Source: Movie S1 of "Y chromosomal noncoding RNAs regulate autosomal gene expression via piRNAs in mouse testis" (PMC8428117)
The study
The authors compare mice with an intact Y chromosome (XYRIII) with mice lacking about two thirds of the Y long arm (XYRIIIqdel), both in the outbred MF1 background. They study RNAs transcribed from Y repeats, sperm proteins and sperm behaviour.

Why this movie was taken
It is the control (wild-type, XYRIII) recording; a separate movie shows XYRIIIqdel sperm. Sperm from the cauda epididymis of adult males about 3 months old were released into warm modified Krebs Ringer medium, diluted, placed in pre-warmed slide chambers under a cover slip, and recorded through a CCD camera on a computer-aided sperm analyser (Hamilton-Thorne) set for mouse sperm. Single greyscale panel; no fluorescent marker is described. The bright objects are not individually labelled. The clock printed at lower left runs from 16:23:47 to about 16:24:02, about 15 s over 451 frames. No scale bar is given.

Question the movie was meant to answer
What is the motility pattern of sperm from XYRIII mice?

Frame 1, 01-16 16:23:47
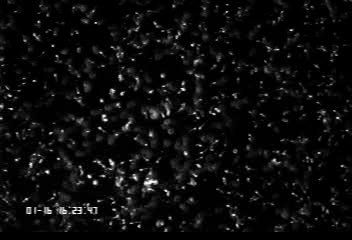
Each of these cells is a mature mouse sperm: a hooked head packed with condensed DNA, a midpiece wrapped in mitochondria, and a long flagellum. Dynein motors slide the axoneme's microtubule doublets against each other, and ATP from glycolysis and mitochondrial respiration powers the resulting bend waves. In the cauda epididymis sperm are stored almost quiescent; in other work, release into bicarbonate- and calcium-containing medium raises cAMP through soluble adenylyl cyclase, and PKA then speeds up the beat. This movie sets the control pattern, with the Y long arm intact, against which sperm lacking much of its repeat DNA can be judged.

At this moment a dense, largely dispersed population fills the chamber. The short, bright commas and rods are probably heads, perhaps with part of the midpiece, which scatter light most strongly; thin flagella are mostly not resolved. Heads point in many directions, with no obvious common heading. Sharp cells lie among blurred discs and rings, so sperm occupy several depths and can swim in and out of focus. A few bright clusters may be sperm stuck together or simply overlapping. One frame cannot separate swimming from immotile cells, so motility must be read from what follows.

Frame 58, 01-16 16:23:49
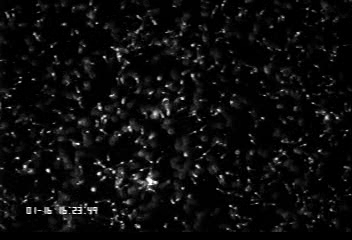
The sperm are behaving as a mixed population in which many swim vigorously. In about two seconds roughly fifty sharp heads or blurred bodies can be followed along smooth paths, at a median of about eight head lengths per second, or around 65 µm/s if a head is 8 µm long. That is close to the 55–63 µm/s of forward progress reported for single activated mouse sperm (PMC4354980). More than half the paths are nearly straight, most others are arcs, and the headings share no direction. Meanwhile about half the sharp heads end within half a head length of where they began, on both sides of the field. Movers passing among fixed cells in all directions rule out bulk flow and point to propulsion by each cell's own flagellum, although the beat waves remain unresolved.

The bright lower cluster stays put but changes outline, from broad to more star-shaped, and the blurred group with upright rods near the centre also persists. Real attachment, to each other or to the glass, now looks likelier than chance overlap. A tethered sperm can still beat, its thrust becoming pivoting rather than progress, so lack of progress alone does not show that an axoneme is inactive. Two neighbouring round bright bodies creep apart, two to three head lengths each, far slower than the swimmers; they may be drifting or only weakly driven.

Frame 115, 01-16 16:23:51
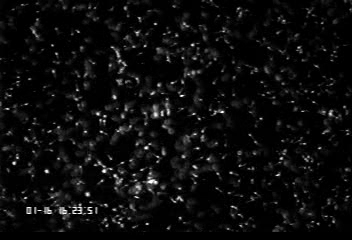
The population keeps its split behaviour, with about fifty more swimmers crossing the field in two seconds, again at roughly eight head lengths per second and with no common heading, while about half the sharp heads hold their place. Between and just above the persistent groups, heads and blurred bodies change places within fractions of a second, as expected if each flagellum drives its own cell. A few paths bend far enough to form loops several head lengths across; in other work, mouse sperm that do not roll about their long axis swim in circles, whereas rolling averages an asymmetric beat into a straight course (PMC4354980). Nearby, a branching set of rods at lower left and many cells toward the right hold both position and angle. Those cells are probably stuck to the glass or immotile, though a tethered sperm need not spin.

The lower cluster dims and loosens over the first second, then brightens again around the same spot, with more bright material beside it. An anchored core with sperm swimming past or tugging at it would explain this. The upright rods near the centre stay roughly parallel, suggesting fixed neighbours.

The two round bodies near the clock keep creeping apart, by under two head lengths each. Both move, slowly and smoothly, in opposite directions, so no shared current carries them. They may be cytoplasmic droplets or non-sperm cells nudged by nearby swimmers, or feebly moving sperm.

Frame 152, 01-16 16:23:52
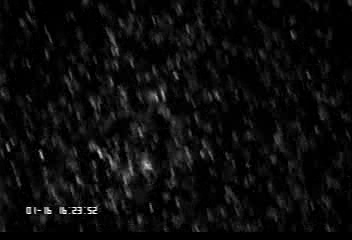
The sperm keep their mixed behaviour for most of this second: some swim while a large share stays in place. A bright head appears just above a fixed group of four near the centre and is gone a fraction of a second later, as expected of a cell swimming through or out of focus. The group of four, the branching rods and the upright central rods hold their spacing, which supports attachment or immotility. The lower cluster stretches briefly, then becomes compact again at the same place, consistent with a live sperm tugging on an anchored core or crossing it.

The final uniform streaking is not a switch to aligned swimming. Attached and free cells smear at the same angle, and recognisable clusters shift together while the clock stays put, so the stage was almost certainly being moved to sample another field. Independent flagella would not produce this, and a current should leave glass-bound cells behind. Motility cannot be judged during the shift.

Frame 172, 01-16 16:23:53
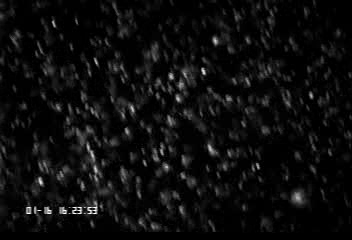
The sperm show no identifiable change in swimming here, because the stage shift noted earlier continues and carries a different part of the suspension into view. The shift pauses for only about a tenth of a second. In that pause the sperm snap into sharp, crowded heads, some with a short thin line that may be midpiece or proximal flagellum, pointing in many directions. The common tilt therefore came from the shift, not from cells aligning their swimming.

Most bright heads hold their spacing during the pause, but that is too brief to call them immotile: a mouse sperm swimming at around 100 µm/s, a typical speed in other work, would cover only about a head length. Movement then resumes, and neighbouring cells travel together. The large, blurred round body near the lower right has been carried in from outside the field, so it is not newly formed; it may be a sperm clump or a non-sperm cell.

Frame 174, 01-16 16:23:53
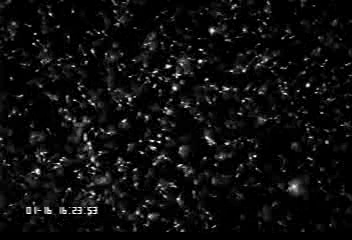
The sperm show no clear change in swimming over these few hundredths of a second. Instead, the carrying motion is dying away: isolated heads, clusters and the large blurred body at lower right all move upward by nearly the same amount, mostly at first, then almost stop. This shared displacement fits the stage shift already described, not a coordinated burst of flagellar beating.

As the shift slows, the shared slanted streaks resolve into separate heads and short rods, so this field also holds a dense, mostly dispersed population. Many of the small rods now look closer to crosswise, but several bright bodies stay round. The first field showed the same bias before the stage moved, and the recording seems to stretch bright objects sideways, so it is not evidence that the cells turned together. The elongated bright group near the centre keeps its form through the stop, probably as attached or overlapping sperm. Individual propulsion can be judged again only if the field now stays still.

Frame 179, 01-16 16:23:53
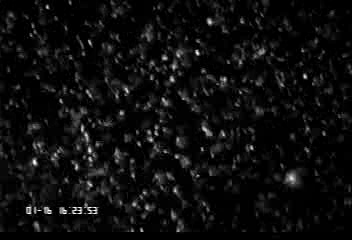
The sperm make no clear headway here. For about the first tenth of a second, isolated heads, clusters and the large blurred body hold nearly the same spacing, then all slide upward and slightly sideways together as the stage shift resumes. The steep streaks at the end follow that shared movement, so they do not show sperm turning or swimming together.

The brief hold says a little about the cells. Rods keep their angles while their neighbours barely move, and many again look crosswise, as in the first field; because the recording probably stretches bright objects sideways, this need not be a real alignment of heads. A few rods near the centre subtly change outline. Flagellar beating could rock a head like this without carrying the cell forward, but the changes are close to frame-to-frame flicker. The elongated central group and its round neighbours travel as a set, so their movement cannot tell attached sperm from free swimmers.

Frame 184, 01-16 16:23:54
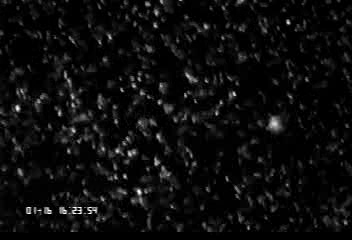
The sperm show no swimming that can be separated from the stage shift, which speeds up and then slows over about a sixth of a second. Sharp heads, the elongated group and the large blurred body all move up and slightly sideways by almost the same distance. Because these cells probably lie at different depths, this further argues against a current, which should run faster in mid-chamber than beside the glass.

The shared motion does offer a rough test. A sperm swimming like those in the first field would gain one to two head lengths on its neighbours in this time, yet the recognisable cells keep their spacing much more closely. These are probably attached, immotile or making little progress. Free swimmers could be lost in the smear, so this says nothing about their share of the population.

The rods look steep throughout, along the direction of travel. That tilt is smear, so it says nothing about how the heads themselves lie.

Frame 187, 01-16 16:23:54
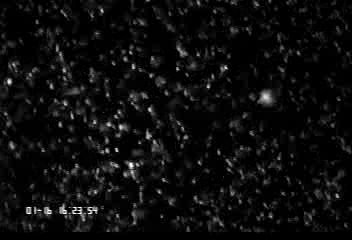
The sperm show no propulsion of their own that can be separated from the stage shift, which carries them up and slightly sideways at a fairly steady rate for about a tenth of a second. Sharp heads across the field and the large blurred body travel almost the same distance. The recognisable cells therefore add little or no progress of their own, although a sperm at about 100 µm/s would gain only about a head length in this time, so slow swimmers cannot be excluded.

In the last frame many steep rods shorten into compact heads, supporting the view that their shared tilt was smear. One bright cell at lower centre still keeps a short extension below its head, probably midpiece or an overlapping neighbour. A pair of heads nearby changes outline slightly, but changing blur explains that as well as a beating flagellum would.

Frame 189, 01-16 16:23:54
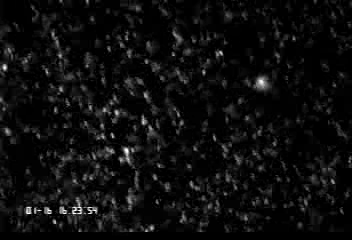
The sperm again show no propulsion that can be separated from the stage shift, which carries them up and slightly sideways, a little faster in the second half of about a fifteenth of a second. Sharp heads at the far left, the pair above the centre and the large blurred body all move almost the same distance.

The bright lower-central cell now looks like part of something longer. Its extension runs on, across a faint gap, into a thin line that keeps its place and shape relative to the cell. The whole is several times longer than one frame's travel, so smear alone cannot make it, although smear draws its parts together. It may be several sperm lying end to end or overlapping, or less likely one sperm with midpiece and part of its flagellum. Its steadiness says little about activity: mouse flagella beat at roughly 3 Hz at rest and 9 Hz after bicarbonate in other work (PMC2991337), so this interval covers less than one cycle.

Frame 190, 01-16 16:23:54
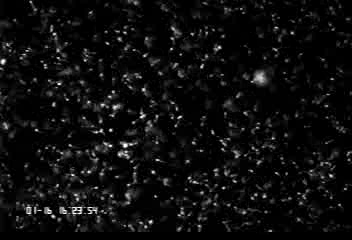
The sperm still show no headway separable from the stage shift: the bright cell at the far left, the pair above the centre and the large blurred body all rise and drift slightly sideways by nearly the same amount. The shared steep streaks then shrink into compact heads and short rods at many angles, so the shift has probably slowed or paused, and the common tilt was again smear.

The sharper view changes the reading of the bright lower-central cell. It separates into a head with material running crosswise and, just below, a tight knot of several bright bodies, while the thin line beneath becomes a row of beads. These are more likely several clustered or overlapping sperm than one cell with a long flagellum.

A few heads nearby now carry fine, short lines, probably midpiece or proximal flagellum. They show where tails may lie, but not yet whether they beat.

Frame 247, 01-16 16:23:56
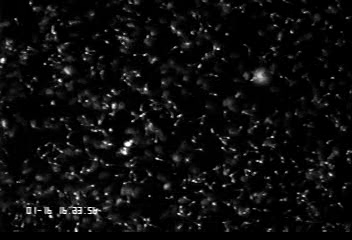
With the stage now still, swimming is plain again. About 35 sperm can be followed in almost two seconds, at a median of eight head lengths per second, or around 65 µm/s for an 8 µm head, across the field and in no common direction. About half the followed paths are nearly straight and most of the rest curve; above the bright cluster, blurred swimmers bend along wide arcs 9 to 13 head lengths across. In other work sperm that do not roll swim in circles, because an asymmetric beat keeps turning them the same way (PMC4354980), so these cells probably roll little.

Among them, well over half of the sharp heads end within half a head length of where they began, rather more toward the right than the left. A sperm moving like the swimmers would have covered about 15 head lengths, so these cells are probably stuck to the glass or immotile, a much firmer test than the earlier short pauses allowed.

The cluster stays anchored, but its upper body enlarges and tilts while the lower one dims, then brightens close beneath it. Tethered sperm pivoting on beating flagella would explain this, though crossing swimmers could too. A round blurred body nearby creeps downward about one and a half head lengths past fixed neighbours, probably drifting. The row of beads now looks like a narrow loop that stays put, perhaps a bent tail or overlapping sperm.

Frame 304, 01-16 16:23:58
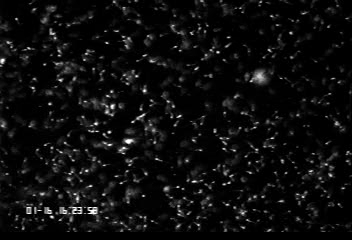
The split between anchored and free sperm holds for nearly two more seconds. About thirty swimmers can again be followed, still near eight head lengths per second and with no shared heading, and more than half of the sharp heads still keep their place. Above the bright cluster, two blurred swimmers keep turning round wide loops and are by now well past half a lap; at this pace one circuit takes about four seconds. They cover ground quickly yet return toward where they started, so speed along the path and net progress are separate properties even in this control.

To the left, small heads and blurred bodies crowd a formerly sparse patch by the end. No shared flow carries their neighbours, so cells swimming in, laterally or from another depth, are the likeliest cause. Above the cluster, a compact group breaks into several rods, then gathers again with more material below; tethered sperm beating or swimmers passing could do this. The cluster's upper body flattens crosswise and lifts by less than one head length while the lower dims into short bars, so its members are probably pivoting rather than swimming.

The narrow loop now opens into a broader arch, so it is no fixed structure; a moving tail or rearranging sperm could explain this.

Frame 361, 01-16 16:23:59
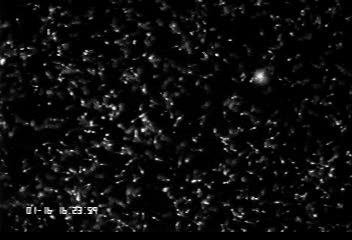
The sperm remain split between stationary cells and swimmers, some 35 of which cross the field at around eight head lengths per second, while the bright cluster partly comes apart. Its upper body edges up and to the right for almost two seconds, covering about five head lengths, until it lies just below the crossed rods. On the way it splits, leaving an upright rod behind while a rounder body travels on, so it probably held more than one cell. Its lower partner stays in place and breaks into short rods. Since many right-side heads hold still, the body probably moved under its own weak flagellar thrust or was nudged by neighbours, although drift at another depth could also carry it. At roughly 20–25 µm/s, assuming an 8 µm head, it travels about a third as fast as the free swimmers.

Above the cluster, wide looping paths continue, so circling is a lasting habit of some cells rather than a brief turn.

Midway, many blurred discs across the left side give way to smaller, sharper heads while the large body at upper right gains a clearer core. So widespread a change suggests refocusing, so it cannot be counted as sperm swimming in or becoming more active.

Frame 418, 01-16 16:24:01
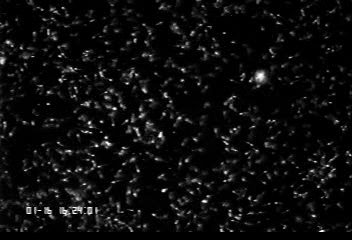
The sperm keep their split between moving and fixed cells, and the slow bright body from the cluster travels on after changing heading. Having climbed up and to the right, it now moves steadily right and slightly downward, nearly five head lengths in nearly two seconds, about the same slow pace as before. An upright rod to its left and a head above it stay in place, so neither the stage nor a shared current at their depth carries it. The turn makes simple steady drift less likely; weak flagellar thrust or pushing by neighbouring sperm fits better. Late on it lengthens and tilts, perhaps as the cell or clump rolls.

Thirty or so other sperm swim around it at about eight head lengths per second, most of them on nearly straight courses and some on curved ones, on both sides of the field. To its left the rounded group stays put but reshapes, as tethered, beating cells could, with swimmers passing through. About half the sharp heads again hold position.

The crossed rods lose their thin diagonal member within the first second while heads beside it stay. It had also faded during the earlier refocusing, so it may have left focus rather than detached.

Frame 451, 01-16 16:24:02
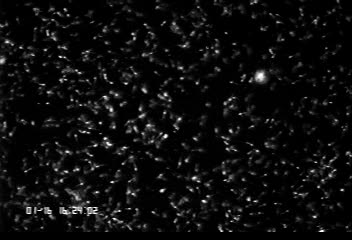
The sperm finish the recording in the same mixed state. Over this last second or so about twenty swimmers can still be followed on both sides of the field at around eight head lengths per second, so the pace has not slackened, while the large blurred body and many sharp heads hold position and exclude a stage shift. To the left of the large body, an upright pair of rods disappears within about 0.4 s, and a blurred disc swells and is gone almost as fast, as expected of sperm swimming away or through focus. Several heads left of the anchored group briefly line up as a curved chain, then break apart. Passing sperm overlapping, or a tethered cell swinging, would explain that better than lasting attachment.

The slow bright body still edges right but covers only about one to one and a half head lengths, roughly half its earlier pace, and draws out into an oblique rod. It may be catching on neighbours or the glass. The control pattern is therefore vigorous, independent swimming across the field by one part of the population among many cells that make no headway; the frame rate and crowding still hide the flagellar beat and prevent a reliable motile fraction.

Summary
Mature sperm swim when dynein slides the axoneme's microtubules, sending ATP-powered bends down the flagellum. In other work, bicarbonate raises cAMP through soluble adenylyl cyclase, and PKA then speeds the beat (PMC2991337). Here only heads, and perhaps midpieces, are clearly resolved, so motility is read from their paths.

From 16:23:47 to about 16:23:52, a dense population was mixed. About fifty sperm could be followed in each two seconds, moving at a median of about eight head lengths per second, or around 65 µm/s for an 8 µm head, with no common heading. About half the sharp heads stayed within half a head length of the same place. From about 16:23:52 to 16:23:54 the stage moved to another field, and the shared streaks and travel were not swimming.

From about 16:23:54 to 16:24:02 the split returned: 30–40 swimmers per two seconds at the same pace, among many fixed heads. Some swam in wide loops. A bright body left its cluster after 16:23:58, turned, then slowed. Some left-side change around 16:23:59 was probably refocusing. The second field had fewer followed swimmers than the first, but within each field speed and activity held roughly steady.

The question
The movie answers in good part. Many XYRIII sperm swim vigorously and cover distance: more than half of the followed paths are nearly straight, most others are arcs, and a few close into loops up to about 13 head lengths across. The rest make no headway, some possibly pivoting on a tether. The evidence is 16:23:47–16:23:52 and 16:23:54–16:24:02, when the stage was still; swimmers moving in all directions past stationary neighbours rule out bulk flow. The streaked frames at 16:23:52–16:23:54 should be excluded.

In the companion XYRIIIqdel recording, the same tracking found only one or two travelling sperm per two seconds, in a field with about half as many stationary heads, and most motile heads there circled on one spot in loops only a few head lengths across. One field of one sample cannot give the size of the genotype difference. Speeds rest on an assumed head length. Crowding, depth and refocusing prevent a reliable motile fraction, and the beat is not resolved.

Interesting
First, about half the sharp control heads make no headway. They could be dead, quiescent or stuck to glass with active tails; tethering to the chamber is common in other work (PMC4354980). I am confident they are stationary, but not why. Viability dye, high-speed flagellar imaging and non-stick coated chambers would separate these.

Second, some control sperm swim in wide circles, one lap taking about four seconds. In other work sperm that fail to roll about their long axis circle, while rolling straightens the path (PMC4354980). The loops are clear; lack of rolling is a guess. High-speed imaging of head orientation would test it, and would show whether the tight circling of XYRIIIqdel sperm comes from lack of rolling, a more asymmetric beat or tethering.

Third, a bright body left its cluster after 16:23:58, turned, then slowed by 16:24:02, at about a third of the swimmers' pace. It could be a weakly swimming cell, or a clump moved by several tails or by neighbours. The movement is clear; self-propulsion is only moderately likely. Labelling heads and tails, then blocking dynein or depleting ATP, would test it; passive drift should survive the block, but jostling by neighbours would also stop.

